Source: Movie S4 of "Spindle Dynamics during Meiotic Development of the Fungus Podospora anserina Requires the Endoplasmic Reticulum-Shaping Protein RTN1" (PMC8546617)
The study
The authors tag or delete the reticulon RTN1 and the related proteins YOP1 and YOP2, which shape ER membranes, and examine ER organisation, hyphal growth and sexual development.

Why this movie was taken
It compares RTN1 with the Spitzenkörper, a dynamic body at the hyphal tip thought to act as a vesicle supply centre for polar growth. A leading hypha of a young colony (about 24 h) expresses RTN1-GFP (green), tagged at its native locus; these strains have a wild-type phenotype. FM4-64 (red) is a lipophilic dye that labels the Spitzenkörper. Live confocal imaging at 27°C, channels captured simultaneously. Panels, top to bottom: RTN1-GFP; FM4-64; merge of the two; FM4-64 over bright field. The tip points left. Printed clock (min:s) runs from 00:00 to 05:02; 209 frames, about 1.45 s apart if evenly spaced. Scale bar 5 µm.

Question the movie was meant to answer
How do the positions of RTN1-GFP and the FM4-64-stained Spitzenkörper compare over time in a live hypha?

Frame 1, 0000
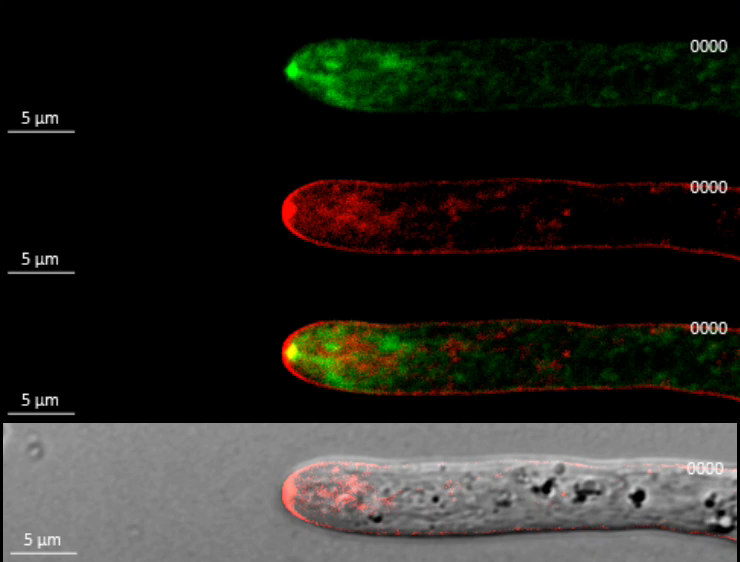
A hypha of *Podospora* grows only at its apex, where secretory vesicles deliver new membrane and wall material. In filamentous fungi, motors carry these vesicles along the cytoskeleton to the Spitzenkörper, which is thought to gather them and pass them on to the apical membrane; its position therefore helps set the growth direction. Behind it, the ER makes the lipids and secreted proteins. Reticulons such as RTN1 wedge into ER membranes and favour high curvature, as in tubules and sheet edges. FM4-64 enters through the plasma membrane and reaches endocytic membranes and Spitzenkörper vesicles. The movie asks whether RTN1 stays with that body as the tip grows.

At the start the hypha is strongly polarised. FM4-64 fills a compact apical body against the tip membrane, lines the cell edge and marks endomembranes mostly in the first 8 µm or so. RTN1 is richest over a similar length, in patches and strands that fade toward the older cytoplasm, and also forms a spot about 1 µm wide at the apex. That spot overlaps the inner part of the FM4-64 body, with dye-labelled membrane in front of it. RTN1 may be in tubular ER reaching the Spitzenkörper or in other curved membranes there; overlap at this resolution cannot separate these. One frame cannot show growth.

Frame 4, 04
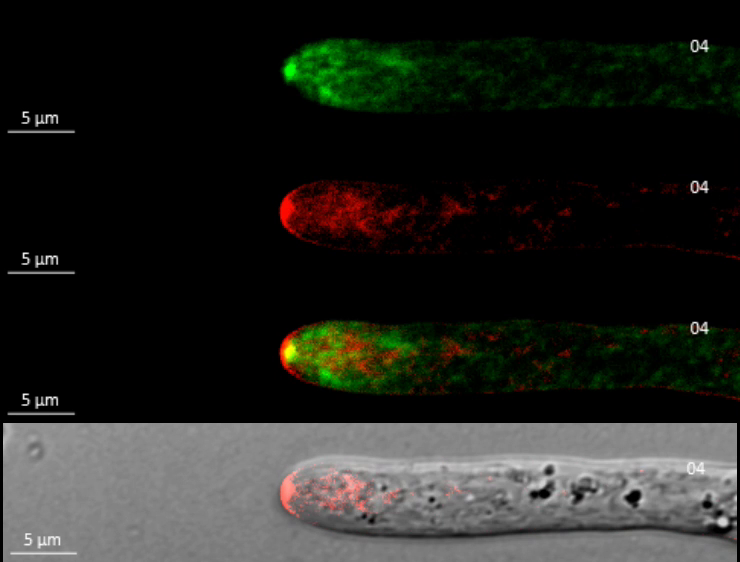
Over these four seconds the hypha appears to extend slightly while keeping its apical organisation. The tip advances by roughly 0.2 µm, close to the measurement limit, and the compact FM4-64 body stays against the apical membrane. The RTN1 spot keeps its place over the inner part of that body, so RTN1 remains in or beside the Spitzenkörper, though so short a step hardly tests whether the two can separate.

Several dark organelles behind the apex shift forward by about 0.3–0.5 µm while a particle in the medium stays still, so they are really moving. Bulk cytoplasmic flow, known in other growing hyphae, could carry them, perhaps with motor transport. Subapical RTN1 patches also rearrange, with one near the apical flank becoming brighter, as expected of a mobile ER network.

FM4-64 fades everywhere, by about three quarters along the lateral plasma membrane but only about a fifth in the endomembranes. The apical body is too bright for its own loss to be read, although its brightest area shrinks by a similar fifth. Bleaching under the laser is the likely main cause, so the fading does not establish membrane uptake.

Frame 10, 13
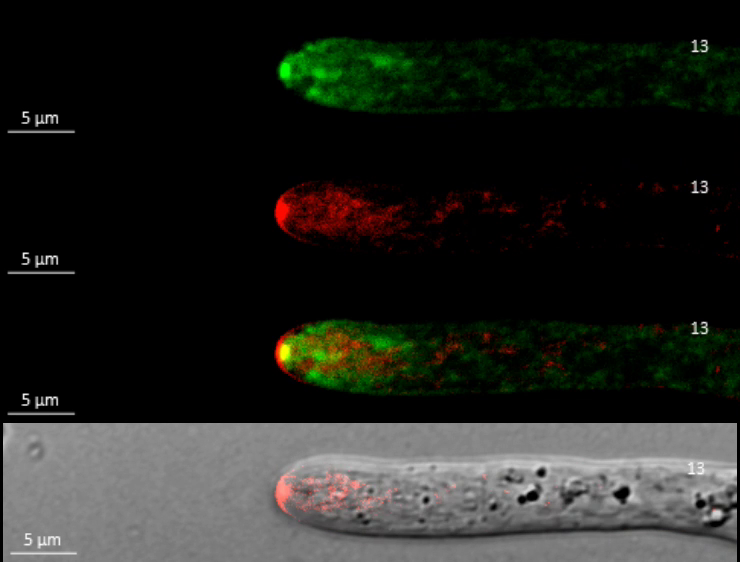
The hypha is now clearly elongating, and its apical machinery travels with the tip. The apex advances about 0.4 µm in 9 s, roughly 2.5 µm/min if sustained, and the FM4-64 body stays pressed against the advancing membrane. The RTN1 spot moves forward by about the same distance and keeps overlapping the inner part of that body. RTN1 is therefore held at the Spitzenkörper, or in membrane positioned with it, rather than being left behind. Coupling to the same cytoskeletal scaffold is one possible explanation.

Dark organelles behind the apex move forward by about 0.4–1 µm, several faster than the tip. Cytoplasm keeping pace with elongation could account for the smaller steps; the larger, unequal ones suggest faster local flow or motor transport.

Subapical RTN1 reorganises: the patch on one flank weakens and another appears near the axis, while a patch on the opposite flank, further back, persists and moves forward with the tip. The ER thus keeps its apical enrichment while its strands remodel.

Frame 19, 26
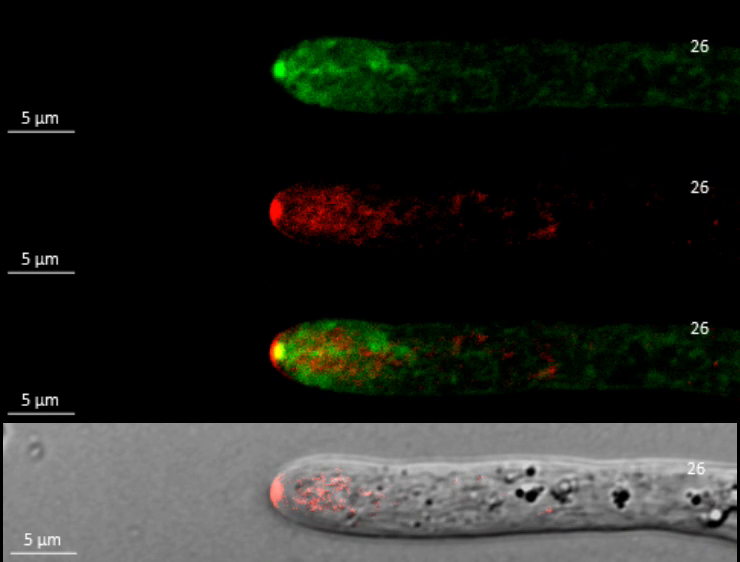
The hypha keeps elongating, with RTN1 and the Spitzenkörper still advancing as a unit. The apex gains about 0.5 µm in 13 s, a little over 2 µm/min and close to the previous rate. The FM4-64 body and the RTN1 spot move forward by similar amounts, and RTN1 still overlaps the body's inner side. This strengthens the case for steady positional coupling, but does not show direct binding.

The organelles behind the tip no longer move as a group. One near the cell edge goes forward about 0.7 µm, mostly early in the interval, then stalls, while others barely shift as the tip pulls away from them. Uniform bulk flow cannot explain this; intermittent motor transport or uneven local flow probably contributes.

The subapical ER also remodels: the axial RTN1 patch gives way to a thin strand behind the apex, while the flank patch persists and broadens. The apical spot thus outlasts the shifting network behind it.

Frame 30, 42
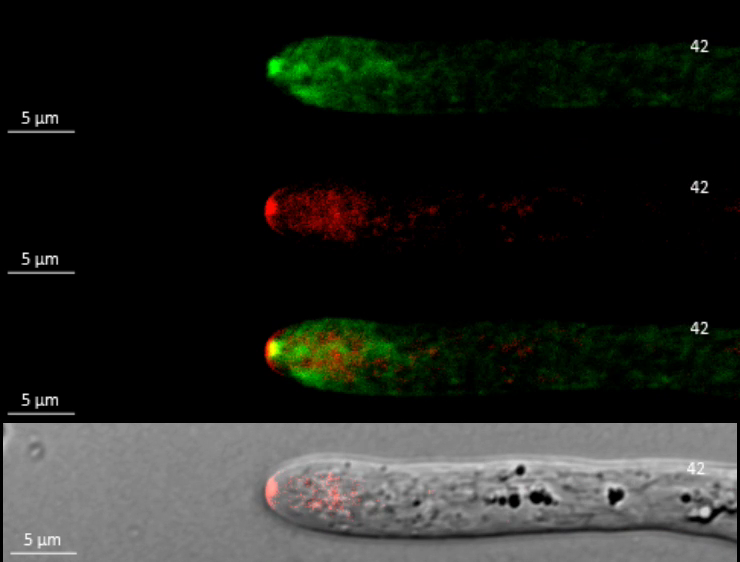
The hypha extends more slowly, and the Spitzenkörper appears to drift slightly toward one flank without losing its RTN1. The tip advances about 0.3 µm in 16 s, roughly 1.2 µm/min. Over several time points, the FM4-64 body and the RTN1 spot shift sideways together by about 0.2 µm while the hyphal sides stay in place. The shift is small, but it suggests that RTN1 follows the Spitzenkörper itself, not simply the tip. In other fungi growth follows the position of the Spitzenkörper [PMC6613077]; no turn is visible here.

Forward organelle transport resumes after the earlier stalls. Dark organelles well behind the apex advance by about 0.4–1.7 µm, mostly faster than the tip, and a clump rearranges into a row along the hyphal axis. Longitudinal cytoskeletal tracks probably contribute, although flow could also align them. Nearer the apex the forward drift has ended: the RTN1 pattern is almost stationary against the wall and FM4-64 endomembranes begin to slip rearward, so the tip now advances away from its subapical membranes.

The ER again remodels: the persistent RTN1 flank patch finally disperses, while RTN1 strengthens along the opposite flank nearer the apex.

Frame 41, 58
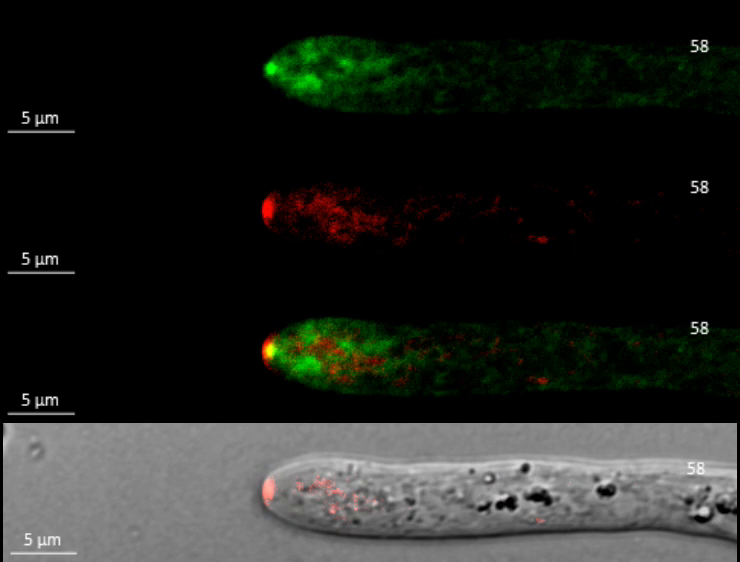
The hypha continues to elongate, perhaps more slowly, while the Spitzenkörper and its RTN1 stay at the apex. The tip gains about 0.25 µm in 16 s, near 1 µm/min. The RTN1 spot advances with the FM4-64 body, still over its inner part, and moves about 0.2 µm back toward the hyphal axis. The earlier sideways drift was therefore probably a small positional fluctuation rather than the start of a turn.

The subapical ER now moves away from the tip. RTN1 strands and patches in the first 7 µm or so slide rearward at roughly 2 µm/min, opposite to growth, while RTN1 along one flank gathers over several seconds into a compact patch about 3 µm behind the apex. A local return flow of cytoplasm or rearward pulling of the ER could cause the slide; the apical spot does not join it. FM4-64 endomembranes lie largely between such RTN1 patches, suggesting that they are mostly a different compartment and that the apical overlap is not simple channel bleed-through.

Some dark organelles farther back advance 0.6–0.8 µm, but one near the cell edge slips slightly rearward, so transport is uneven.

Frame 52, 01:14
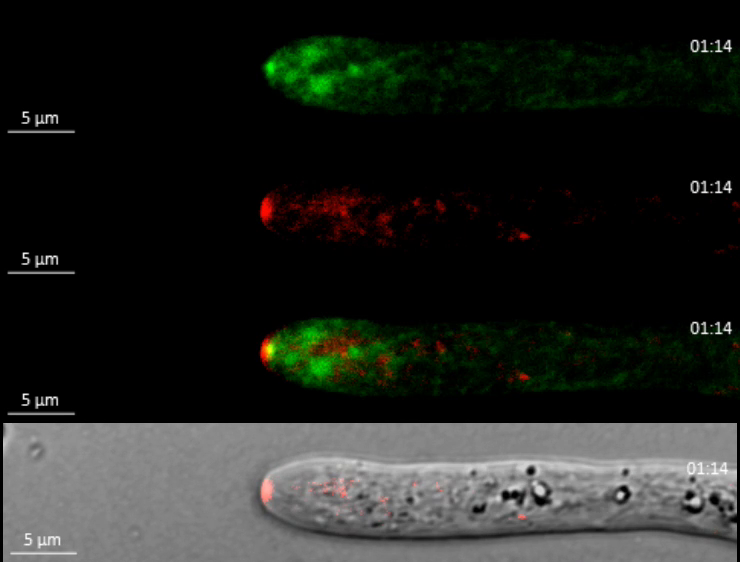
The hypha barely extends in these 16 s, about 0.1–0.2 µm, but its apical organisation holds: RTN1 still overlaps the inner part of the FM4-64 body at the tip. This supports the slowing suspected earlier, though each step is near the measurement limit.

Behind that spot the subapical contents keep sliding rearward. The compact RTN1 patch persists but moves about 1 µm away from the apex, a smaller axial patch also moves back, and FM4-64 endomembranes between them drift the same way, at about 2–3 µm/min overall. Movement shared by two compartments suggests that the cytoplasm near the tip is flowing or being pulled back, rather than the ER alone remodelling. The apical RTN1 is not carried with it, so it is retained with the Spitzenkörper.

Farther back, traffic runs both ways. An FM4-64-labelled endomembrane, possibly an endosome or vacuole, advances about 1.3 µm along one flank, while two dark organelles nearer the opposite flank retreat about 1.3 and 2.2 µm. Uniform forward flow cannot do this; motors pulling in opposite directions probably contribute, although local counterflow remains possible.

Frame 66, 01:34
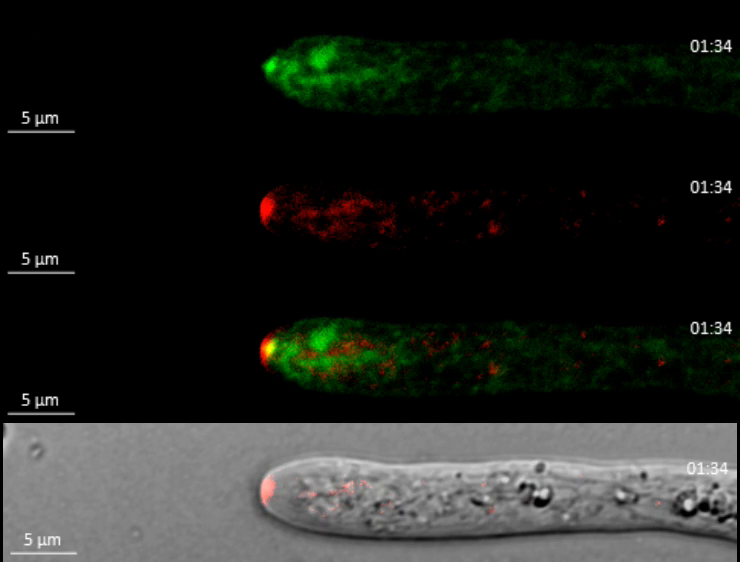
The hypha has almost stopped elongating, yet it keeps its Spitzenkörper and the RTN1 associated with it. The tip advances no more than about 0.1 µm in 20 s, and the RTN1 spot still overlaps the inner part of the FM4-64 body. The association therefore does not depend on measurable extension. In other fungi, hyphae grow in pulses, so this may be a pause; imaging stress is another possibility.

The subapical ER keeps sliding rearward, now at about 1.5 µm/min, and remodels as it goes. One flank's RTN1 patch shrinks and disperses into an axial strand, while the opposite patch becomes compact and brighter. Neither movement nor remodelling depends on tip advance.

Organelle traffic also continues. The FM4-64 endomembrane moves steadily tipward by about 2 µm, roughly 6 µm/min, against the rearward drift nearer the tip, so it is probably pulled by motors. A dark organelle near the opposite flank edges forward, then reverses and retreats about 1 µm. Such a reversal fits switching between opposing motors, although local backflow could contribute.

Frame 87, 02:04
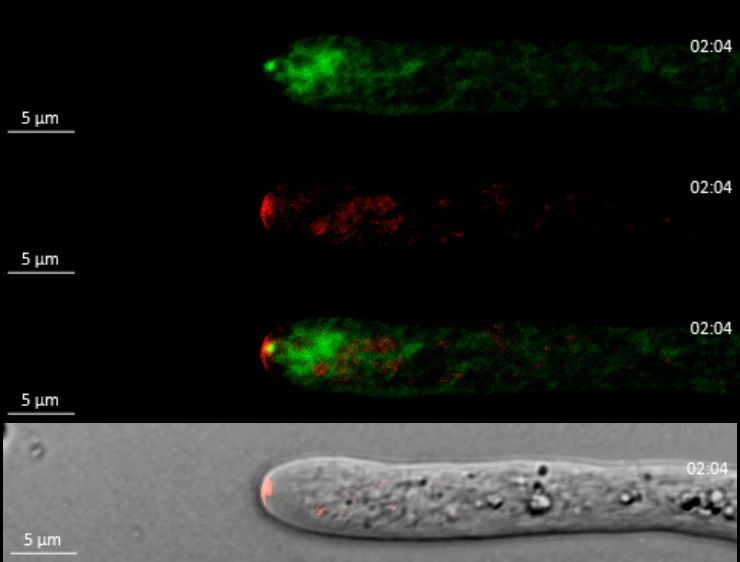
The hypha has now stopped extending, with no measurable tip advance in 30 s, and its Spitzenkörper seems to be losing material. The FM4-64 body holds its shape at first, then, mainly in the last 10 s, thins from a deep cap to a dimmer crescent along the apical membrane. FM4-64 elsewhere also fades by about 30%, as much as the cap does overall, so bleaching accounts for much of the dimming; the change of shape and the faster loss at the end are better signs that vesicle supply has fallen below discharge or dispersal. In other fungi, extension stalls when the Spitzenkörper is lost [PMC6613077], and a crescent of vesicles goes with slower growth [PMC12704382].

RTN1 stays at the apex as a smaller, sharper spot, now at the inner edge of the crescent. It therefore persists as the dye-labelled pool thins, as expected if it marks a distinct part of the apical complex.

Behind it, the flank RTN1 patch stretches into an oblique band, then merges with neighbouring strands into a broad mass about 3–5 µm from the tip, as the surrounding ER still drifts rearward. FM4-64 endomembranes become concentrated mostly behind and beside that mass, while a weakly labelled gap separates it from the apical spot.

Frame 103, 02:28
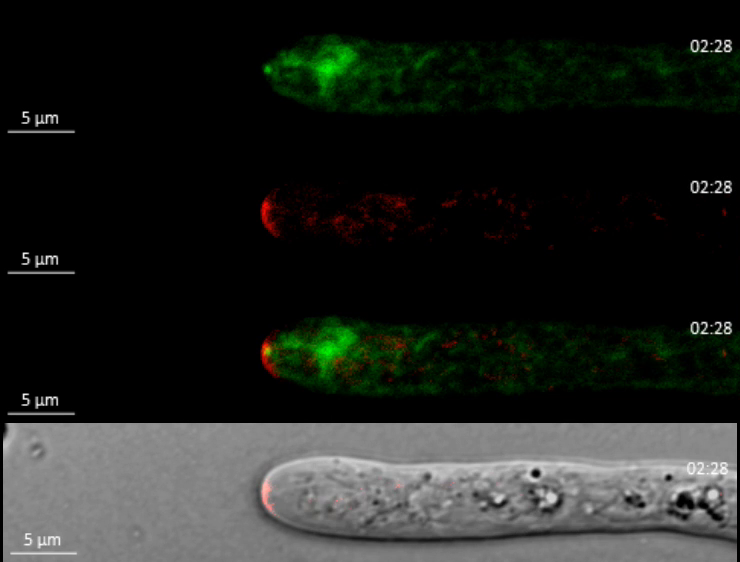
The hypha is still stalled, and its Spitzenkörper is no longer a focused cap. FM4-64 at the apex is weakest at about 02:12–02:18, then partly recovers in the last seconds as a thin crescent spread along the dome, mostly toward one flank. Dye elsewhere keeps fading, so bleaching alone cannot explain this; probably the vesicle pool is dispersing along the membrane, though dye in the plasma membrane itself could contribute. In another fungus, vesicles that visit shifting parts of the dome form similar crescents in slower hyphae [PMC12704382].

The RTN1 spot dims by about a third, stays small and ends about 0.2 µm toward that same flank. It now lies within the crescent rather than at its inner edge, so RTN1 stays with the apical complex even as that complex loses its focus.

The subapical ER draws the other way: its RTN1-rich mass compacts and its centre shifts rearward by about 1 µm, at up to 3 µm/min, leaving a thin meshwork between it and the apex. One dark organelle advances about 0.5 µm while a neighbouring vacuole-like body slips back somewhat more, so the stalled cell still supports transport.

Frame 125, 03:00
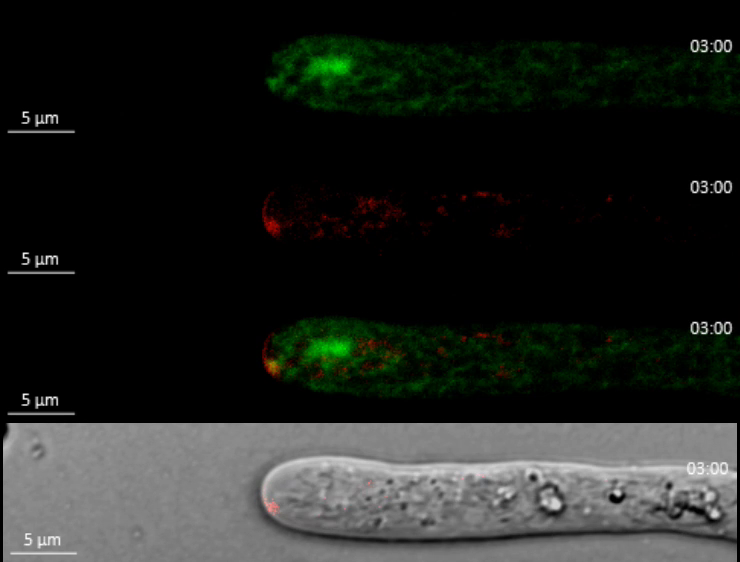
The hypha is still not extending, but its Spitzenkörper moves off-axis. FM4-64 keeps a central cap until about 02:38 and thins along the dome; at about 02:46 its densest part shifts within seconds by about 1 µm toward one flank, where it remains at 03:00 with only a faint rim elsewhere. A focused vesicle pool probably re-forms there, or a surviving core shifts sideways. Growth in other fungi follows the Spitzenkörper's position [PMC6613077]; no bulge is visible yet.

RTN1 makes the same move, but slightly later. It is still near the old centre at 02:46–02:49, crosses about 1 µm during the next 10 s, dimming on the way, and ends broader within the dense FM4-64 patch. With no growth to carry both forward, this is the strongest evidence yet that RTN1 follows the Spitzenkörper rather than the geometric apex, while the brief lag suggests that the two are not one rigid structure. Both signals are weak here, so the lag is approximate.

The long rearward slide of the subapical ER ends. Its RTN1 mass compacts, then elongates into a bar nearer the opposite flank, while meshwork refills the dome. In Neurospora, cytoplasm draws back before the Spitzenkörper disappears and new ones nucleate during apical branching [PMC6613077]; a related sequence is possible here.

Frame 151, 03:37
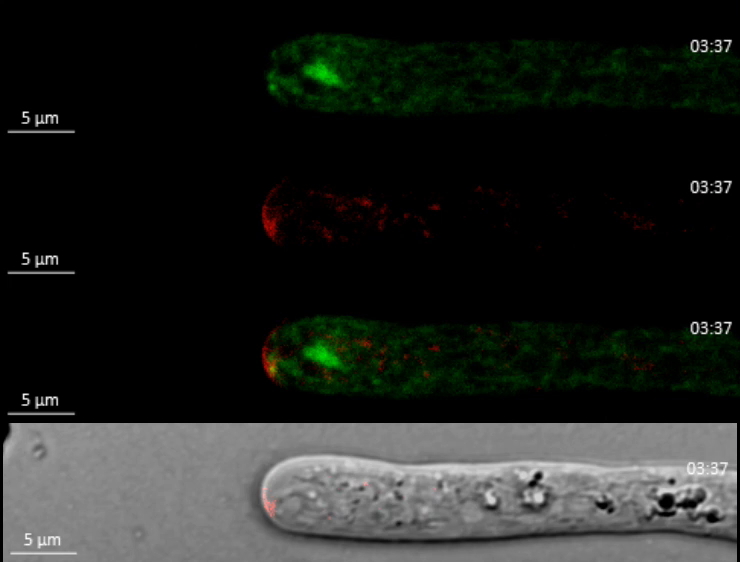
The apex makes little or no advance in 37 s, but the hypha is still expanding: the dome swells sideways and becomes blunter. About 2 µm behind the apex it widens from roughly 5.1 to 5.5 µm, continuing a slower broadening during the stall, while the older tube keeps its width. Surface growth has therefore been spread over the dome rather than stopped, as expected when vesicles lack a focused Spitzenkörper. In Neurospora, growth also becomes slow and uniform while the Spitzenkörper is absent during apical branching [PMC6613077].

FM4-64 thins to a faint crescent between about 03:08 and 03:26, then thickens again by 03:37, weighted toward the same flank. Bleaching cannot explain the recovery. Renewed vesicle delivery probably does, although a focus change could contribute. RTN1 has no sharp apical spot for much of this time; its weak remainder lies mostly on the same flank and overlaps the thicker crescent by 03:37. Coupling is therefore least certain here.

The main RTN1-rich ER mass compacts, then stretches obliquely, ending about 0.5–1 µm nearer the apex and closer to the axis. Beside it an RTN1-poor space opens, perhaps a vacuole-like organelle. The cytoplasm has reversed: the ER now creeps tipward and organelles farther back advance by about 1 µm, mostly after 03:18, so forward transport or flow returns before marked elongation.

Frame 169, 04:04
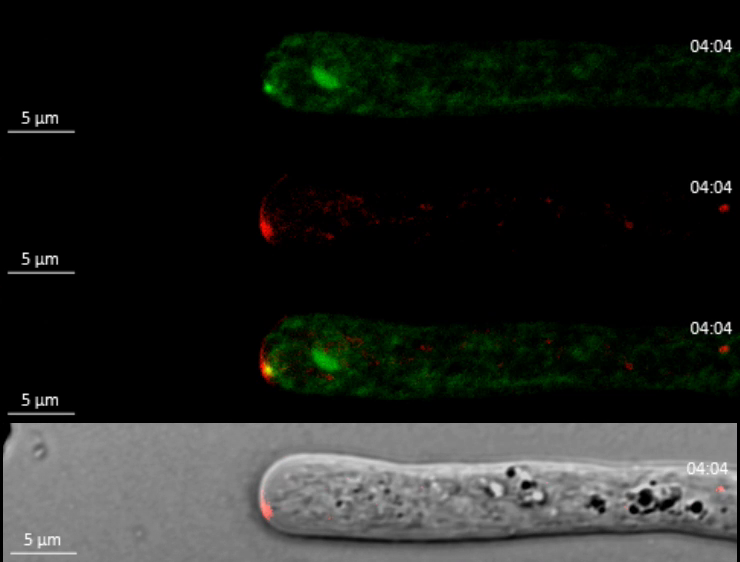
The hypha rebuilds a focused Spitzenkörper off-axis, and RTN1 concentrates within it again. FM4-64 gathers from a diffuse crescent into a dense patch on the same flank, mostly by 03:46–03:50. RTN1 is weak and fragmented at first, then sharpens into a bright spot by 03:50 that persists over the patch's inner part. Both recover the compact arrangement seen during growth, so RTN1 probably belongs to a reassembling apical complex.

Expansion now becomes uneven. The axial tip advances about 0.3 µm in 27 s, but the surface over the FM4-64 patch moves out more than the axis or the opposite shoulder, and the whole dome still broadens, to about 5.9 µm wide 2 µm behind the apex. New growth is thus starting where the Spitzenkörper re-formed, on top of continuing general swelling; no beak is visible.

The main RTN1-rich ER mass stretches obliquely by 03:46, then contracts into a smooth oval about 5 µm behind the tip, so it does not supply the apical spot by visibly moving into it. Farther back, dark organelles advance unequally, by about 0.6–1.9 µm, while a neighbouring vacuole-like body barely moves. Selective motor transport or uneven flow could be bringing material tipward as the Spitzenkörper recovers, although these frames do not link the two.

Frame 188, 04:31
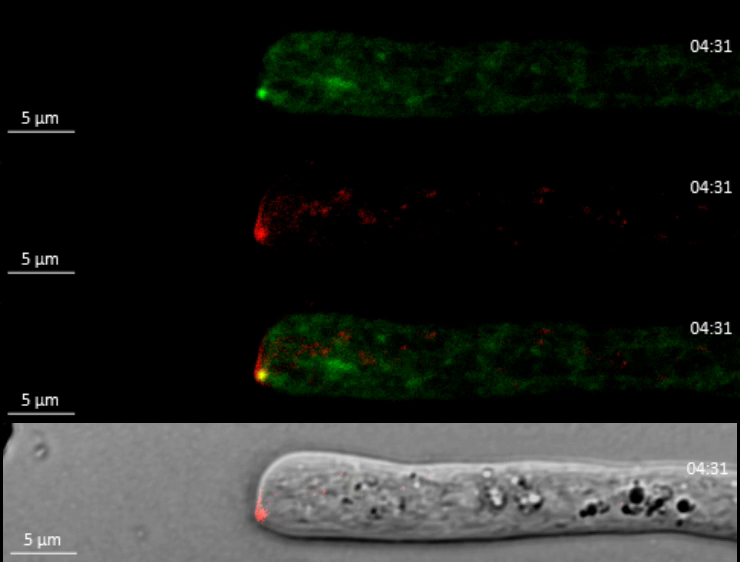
The hypha now grows chiefly where the Spitzenkörper re-formed rather than at the old geometric apex. Over 27 s the flank-side surface advances about 0.5–0.7 µm, 1–1.5 µm/min, while the old axis gains about 0.2 µm and the opposite shoulder less, so the tip becomes lopsided with a slight point over the FM4-64 body. The earlier off-axis shift therefore preceded focused asymmetric growth, as expected if the Spitzenkörper concentrates vesicle delivery there; a full turn is not yet visible.

The RTN1 spot moves steadily with that body, about 0.5 µm forward and a similar distance toward the flank, and ends compact and bright within its densest part. RTN1 thus follows the Spitzenkörper into the new growth direction.

The RTN1-rich ER mass instead stretches from an oval into a thin strand by 04:18, then becomes a fainter, diffuse patch, consistent with its contents spreading back into the network. Farther back, large dark organelles advance about 0.5–0.9 µm, so forward transport or flow accompanies the focused growth.

